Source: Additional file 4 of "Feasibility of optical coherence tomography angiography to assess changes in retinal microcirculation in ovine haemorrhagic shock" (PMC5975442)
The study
The authors withdraw blood stepwise (3 × 10 ml per kg body weight) from five healthy, anaesthetised, ventilated female sheep, then infuse 10 ml per kg of balanced hydroxyethyl starch (6% HES 130/0.4) over 30 min. They image the retina of one eye by OCT angiography and the conjunctiva of the other eye by video microscopy.

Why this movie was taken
It is the representative conjunctival video for the time point after starch infusion; companion videos cover baseline and haemorrhagic shock. It was recorded with a hand-held type incident dark-field microscope (CytoCam), without dye; red blood cells absorb the light, so blood appears dark on a pale background. Single greyscale panel with black side borders. Original recordings were 5 s each; no clock or scale bar is visible in the frames supplied. The first usable frame shows only coloured blocks on black, possibly a decoding artefact. The analysis concerned small vessels (under 20 µm).

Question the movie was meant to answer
What does blood flow in the conjunctival vessels look like at this time point, and which vessels are perfused?

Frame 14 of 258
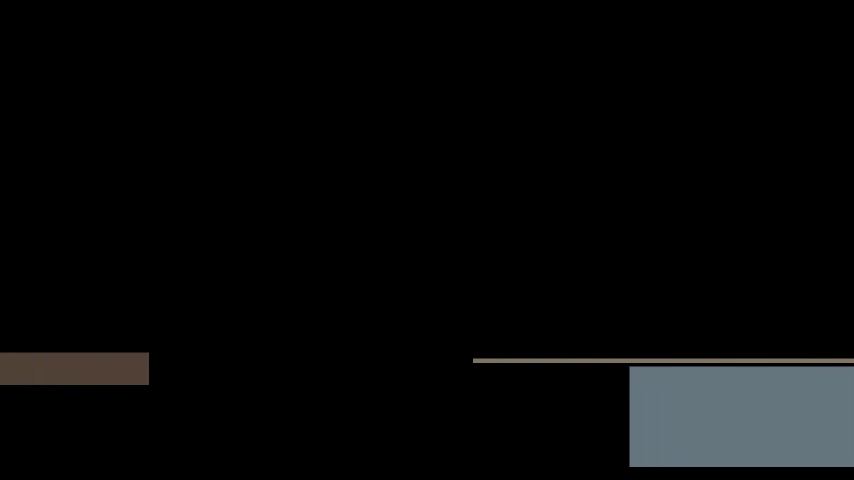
The conjunctiva is a thin, transparent mucous membrane over the white of the eye, fed by small arterioles that branch into capillaries and drain into venules. Arteriolar smooth muscle sets how much blood enters, and red cells, deforming to pass the narrowest capillaries, deliver oxygen across the endothelium. Haemoglobin in those cells absorbs the light, so a vessel is visible only where it holds red cells; one carrying plasma alone would be missed.

In haemorrhage generally, sympathetic and hormonal vasoconstriction diverts blood from the surface tissues toward heart and brain, and small vessels can slow, flow intermittently or stop. This sheep has already lost blood in steps and then received starch, a colloid that stays largely in the circulation, restoring volume and venous return but no haemoglobin. The blood should therefore be diluted and less viscous, so flow may recover while each vessel carries fewer red cells. The movie tests whether small conjunctival vessels, under 20 µm, are again perfused.

The state of this bed cannot yet be judged: the frame holds only flat blocks, probably a title graphic or decoding fault, with no vessel or tissue. Its blankness says nothing about perfusion.

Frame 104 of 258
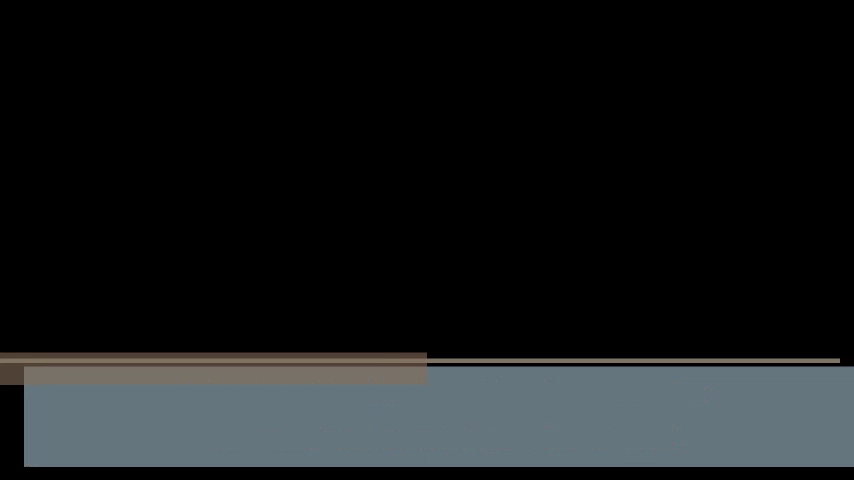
The conjunctival circulation has not yet been shown, so nothing can be said about which vessels carry blood or how fast. The title that came and went in this interval reads "Conjunctival microcirculation after resuscitation with HES 130/0.4", which places the coming recording after the starch infusion; the earlier blocks were therefore an animated title card, and the decoding fault I suggested can be dropped.

When the tissue appears, two effects of resuscitation need to be judged apart. If restored volume has raised driving pressure and arteriolar constriction has eased, red cells should stream continuously through the small vessels. If dilution dominates what we see, capillaries may flow briskly yet carry widely spaced red cells with plasma gaps between them, so convective flow could recover further than oxygen delivery. Both are expectations, not observations from this movie.

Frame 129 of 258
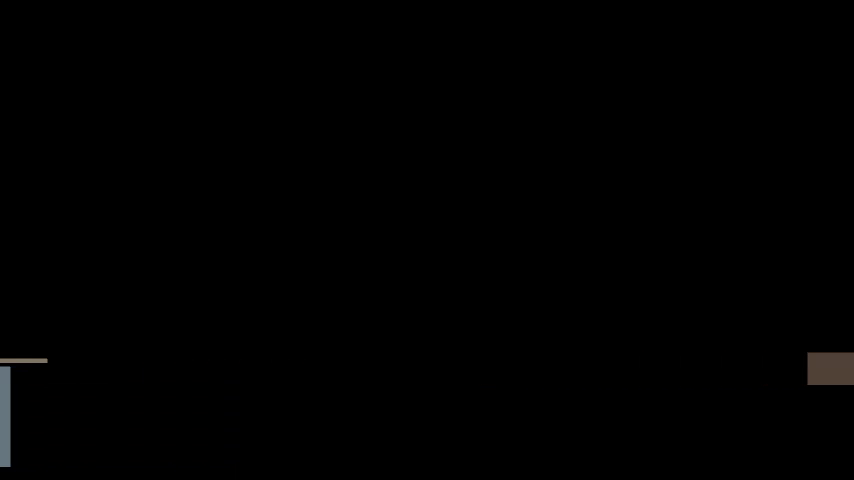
The conjunctival bed is still out of view: over this interval the title card only clears away, and no vessel, red cell or tissue appears, so perfusion after starch remains unjudged and both expectations set out earlier stand untested.

Half of the file has now passed without tissue, so whatever follows will be a short sample of this circulation. That limits what it can show. In microvascular beds generally, red cells cross a capillary within about a second or so, so a few seconds is enough to tell streaming from stalled flow. Arteriolar vasomotion, by contrast, usually cycles over several seconds or longer, so a capillary found empty could be resting between flow periods, filled with plasma alone, or truly shut, and a brief clip may not separate these.

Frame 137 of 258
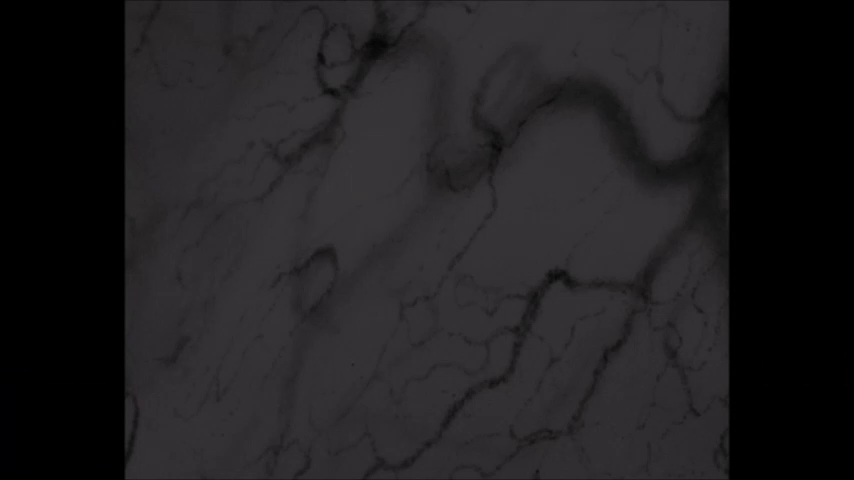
The conjunctival bed is now in view, and it holds red cells at every level of its branching after starch infusion, from a broad, winding trunk down to thread-like capillaries. The trunk is blurred, so it probably lies deeper, in the episclera or deep conjunctiva. Sharper, medium-sized vessels join it through angular branches and probably are venules collecting from the capillary mesh between them, although only flow direction can separate them from arterioles.

Several of the finest vessels look beaded or broken, with dark segments separated by pale gaps. Red cells travelling in single file with plasma between them would give this, and haemodilution would widen the gaps; but capillaries normally look somewhat beaded too, and parts may dip out of focus, so this only fits the dilution idea.

Red cell filling is not yet proof of perfusion, because stalled cells absorb light equally well. The overall dimness is probably the video fading in, and says nothing about blood content.

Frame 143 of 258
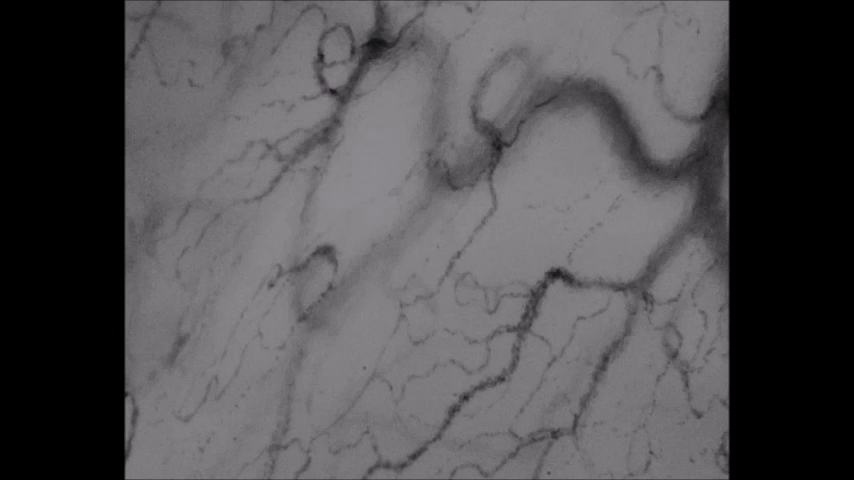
Red cells are now moving through at least some of the small conjunctival vessels. In the fine vessels on the side away from the trunk, dark segments and pale gaps rearrange while the vessel paths stay put. In one sharply focused small vessel at the edge of the view, a gap interrupts the column and then fills again. Stalled cells would keep their pattern, and a general fade-in would brighten all segments alike, so passing red cells and plasma gaps explain this better, though focus may contribute in the faintest vessels.

A capillary crossing the pale tissue near the trunk now resolves into a dotted file, and the medium-sized vessels look granular rather than uniformly dark. Both suit spaced red cells in diluted blood, but without a baseline they do not prove dilution. The segments change too much between frames for me to follow individual cells, so speed and direction remain unknown. Calibres show no clear change, giving no sign of arteriolar adjustment in this brief interval.

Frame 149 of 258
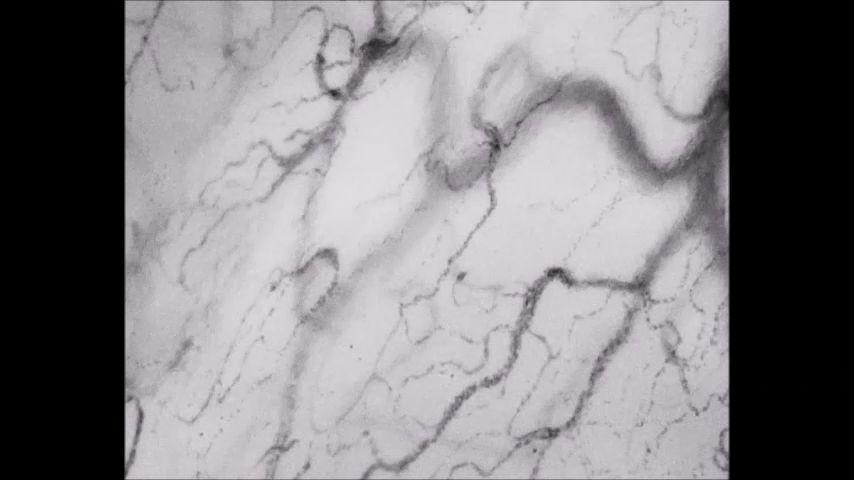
Red cells keep passing through the fine conjunctival vessels, and their supply is uneven from moment to moment. Beside the blurred dark patch on the side away from the trunk, a hooked capillary breaks into separate segments and then refills along most of its course, while the patch itself stays put. The small vessel descending from the trunk's bend likewise shows a clear gap in its column and then looks more continuous. Passing groups of red cells and plasma gaps explain this better than focus alone, since nearby structures change little.

In the capillary loop beside the central venule-like vessel, most of the path pales and a compact dark spot appears at one end. It is present in only one distinct image, shown twice, so nothing yet says that it is held there: a red cell cluster caught in passing would fit, and so would a segment seen end-on. Whether it is still there afterwards will help decide.

The medium-sized vessels stay filled at unchanged calibre, so varying red cell entry at capillary branch points is a likelier cause than arteriolar closure. Flow direction remains unreadable. The brightening is only the fade-in, not a loss of haemoglobin.

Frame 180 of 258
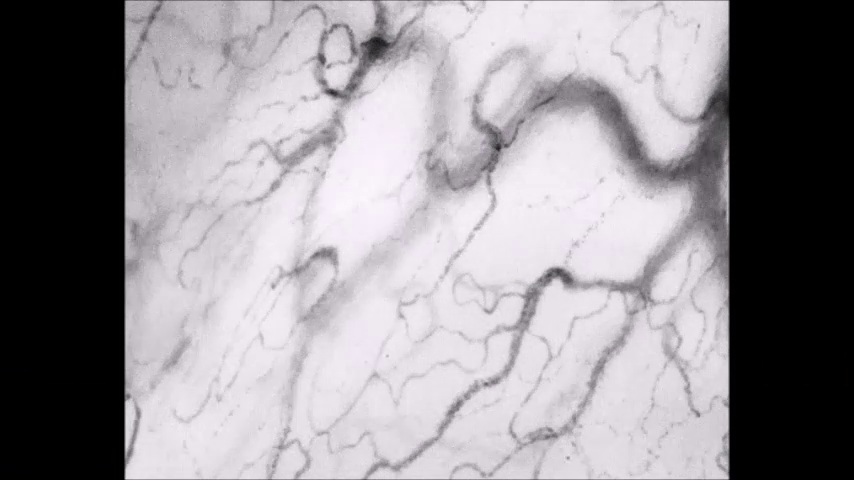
The capillary network keeps carrying red cells, and no small vessel stays shut. In the loop beside the central venule-like vessel, the compact dark spot is gone in the next distinct image. The loop then fills, breaks into short dark segments around its turns about halfway through the interval, and fills again. Successive clusters of red cells separated by plasma explain this best, and argue against lasting obstruction or a fixed segment seen end-on.

Filling differs between neighbours. Beneath the trunk, next to the dotted capillary, a second fine path is faint at first, gathers a beaded file by about frame 166, and is nearly empty a few images later. The dotted capillary rises and falls at other moments, which shared focus or brightness would not produce. Both paths are open, so branch points probably share red cells unevenly: in model networks, red cells tend to enter the branch with the higher flow, leaving the slower one more plasma (PMC5114676). Dilution alone should thin all capillaries together.

The trunk and medium-sized vessels keep their calibre, giving no sign of vasomotion. Their columns look smoother at the end, but the closing images repeat those of frames 141–144, where the columns were granular. The smoothness is therefore image encoding, not faster flow or a change in haematocrit. Direction and speed remain unreadable.

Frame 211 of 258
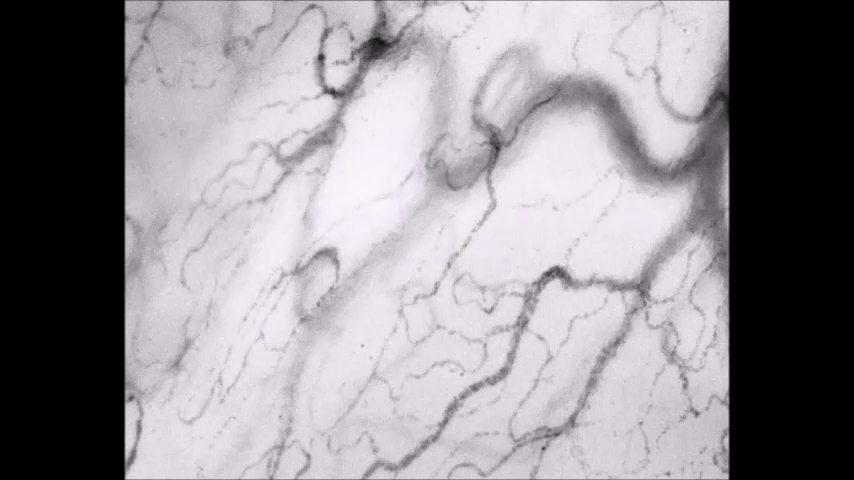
The conjunctival bed shows no new behaviour here, because the recording has started again: the images repeat those of frames 144–175, with the same red cells and plasma gaps in the same places. Living flow would not restore every cell to its position, so what looks like recurrence is replay. The dark spot that reappears in the loop beside the central venule-like vessel is the same passing cluster shown a second time, and does not mean that red cells repeatedly bunch at that turn. The second path beneath the trunk likewise fades and gathers its beaded file exactly as before, which is no fresh resupply.

The repeat does allow one distinction. Where the same moment is shown twice, the venule-like columns can be granular in one showing and smooth in the other, so changes in smoothness alone say nothing about red cell spacing or clumping. The segments and gaps in the capillaries do return at the same positions, so they belong to the blood and not to the encoding.

The evidence for perfusion therefore still comes from one short stretch, about thirty distinct images, or little more than a second if the original ran at 25 images per second. That shows red cell traffic in small vessels, but is too short to reveal slow vasomotion or lasting change.

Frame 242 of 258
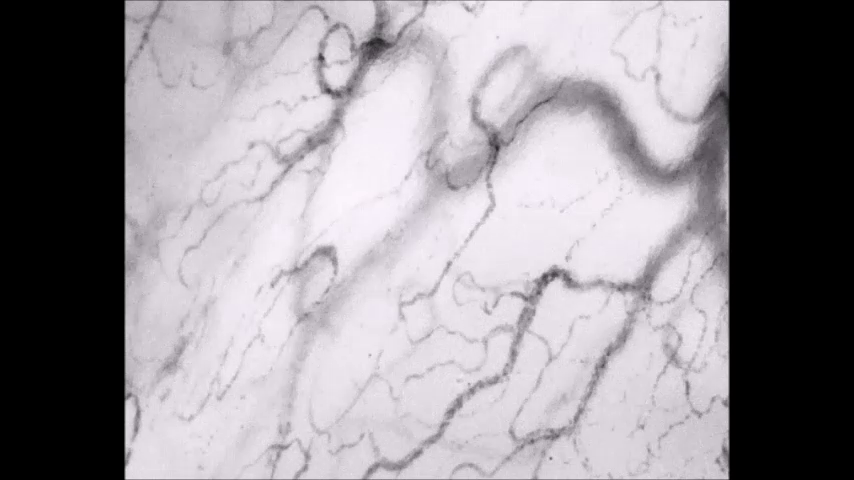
The same stretch of red cell traffic is still being shown: these images repeat frames 175–206, and from about frame 220 onward some moments appear for the third time. The changes in the two capillaries beneath the trunk, the second path thinning, regaining a partial file and ending broken, are those already seen, including the dark spot that appears once more in the central loop. They cannot count as further fluctuation, recovery or loss.

What the one stretch does support is unchanged. Both capillaries beneath the trunk are open and hold sparse, rearranging red cells, with more in some images than in others. Capillaries generally hold fewer red cells than the larger vessels feeding them, because the cells travel nearer the fast centre of the stream than the plasma along the wall; starch dilution and uneven sharing at branch points would probably exaggerate this. Oxygen would then reach this tissue in small, irregular packets even though the path is perfused.

The venule-like vessels stay filled at steady calibre. Because the same images recur, their steadiness is not evidence over a longer time, and arteriolar vasomotion with a cycle of several seconds could not have shown itself. Speed and direction remain unreadable.

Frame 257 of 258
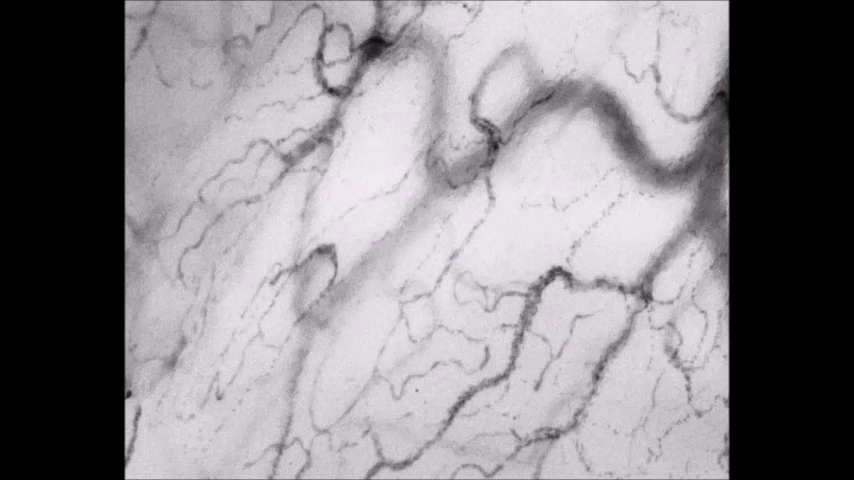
After starch infusion, the conjunctival bed is still carrying red cells at the end of the clip, and the last images show new moments after the replay. Up to about frame 250 most images still resemble the earlier stretch, with growing differences; the final few match none of it.

In these, filling shifts sharply from image to image. Beside the blurred dark patch, the hooked capillary is filled around its turn, then breaks up in the last image, leaving a blunt dark end at its inner bend and only a fragment in the hook. The capillary between the two venule-like vessels first keeps a dark stub near the central vessel, then a segment further along with a blunt end, while its lower part empties. A branch on the other side of the central vessel also holds a short, sharply ended column. Such ends are the edges of red cell groups with plasma beyond them. Beneath the trunk, by contrast, both the dotted capillary and its neighbour are well filled, while the vessel descending from the trunk's bend is paler and broken, though no more than it has been before.

Opposite changes in neighbours suit shifting red cell distribution better than a bed-wide pressure change. The slight final darkening is probably a fade-out. The larger vessels keep their calibre, so vasomotion remains undetected, and speed, direction and recovery from shock cannot be read from this clip alone.

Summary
Arterioles supply the conjunctival capillaries, which drain into venules. Haemoglobin makes red cells visible, while plasma-only flow stays hidden. Starch restores volume but not haemoglobin, so it should leave diluted blood. Frames 14–129 show only the title card.

From frame 137, red cells occupy a blurred, probably deeper trunk, medium-sized vessels that are probably venules, and fine capillaries. By frame 143, dark segments and pale gaps rearrange along fixed paths, indicating red cell traffic. The loop beside the central venule-like vessel pales, shows a compact dark spot in one image (frames 148–149), fills, breaks up and fills again by about frame 174. Beneath the trunk, one capillary gathers a beaded file by frame 166 and is nearly empty at frame 171, while its neighbour varies at other moments. Frames 177 to about 244 then replay the same stretch, every 36 frames, so later repeats of these events are not new. The last images (253–257) are new: red cell columns with blunt ends appear in several capillaries, and both paths beneath the trunk are well filled. Medium-sized vessels stay filled at steady calibre, so uneven sharing at branch points is a likelier cause than arteriolar closure.

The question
The movie answers this partly. Several small conjunctival vessels are perfused after starch: the capillaries beneath the trunk, the loop beside the central vessel, the hooked capillary and the capillary between the venule-like vessels all change red cell content, and none that was followed stays stopped. Their red cell supply is irregular and differs between neighbours. The trunk and medium-sized vessels stay filled; filling alone does not prove flow, especially in the blurred trunk. The evidence covers little more than one stretch of about thirty distinct images plus a few at either end, so persistence and slow vasomotion cannot be judged. Speed and direction are unreadable: from one distinct image to the next the red cell pattern is replaced and does not visibly shift. Empty or plasma-only vessels cannot be counted, and recovery would need the same site followed at baseline and in shock; the companion videos show other vessel fields.

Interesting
1. Neighbouring capillaries beneath the trunk vary at different moments (frames 149–176), unrelated to image sharpness. Branch points may be redistributing red cells, giving patchy oxygen delivery. I am fairly sure of the variation, less of its cause. Space-time plots of the original recordings, with haematocrit at each stage, could test this.

2. In the companion shock video, red cell columns in several vessels shift by a short, consistent distance between images, and roughly twice as far over two images; here no such shift can be found. Faster flow after starch would do this, since cells would move further than the pattern can be followed. Confidence is low to moderate, because the fields differ and the movies were edited and looped. The original recordings at known frame rate, on matched vessels, would decide.

3. In the last images, some capillary columns end bluntly (frames 256–257). Red cell groups separated by long plasma gaps would fit, perhaps widened by dilution, or white cells could hold back trains of red cells. Confidence is low with so few images. Labelled white cells, and gap lengths measured before and after starch at known haematocrit, would separate these.

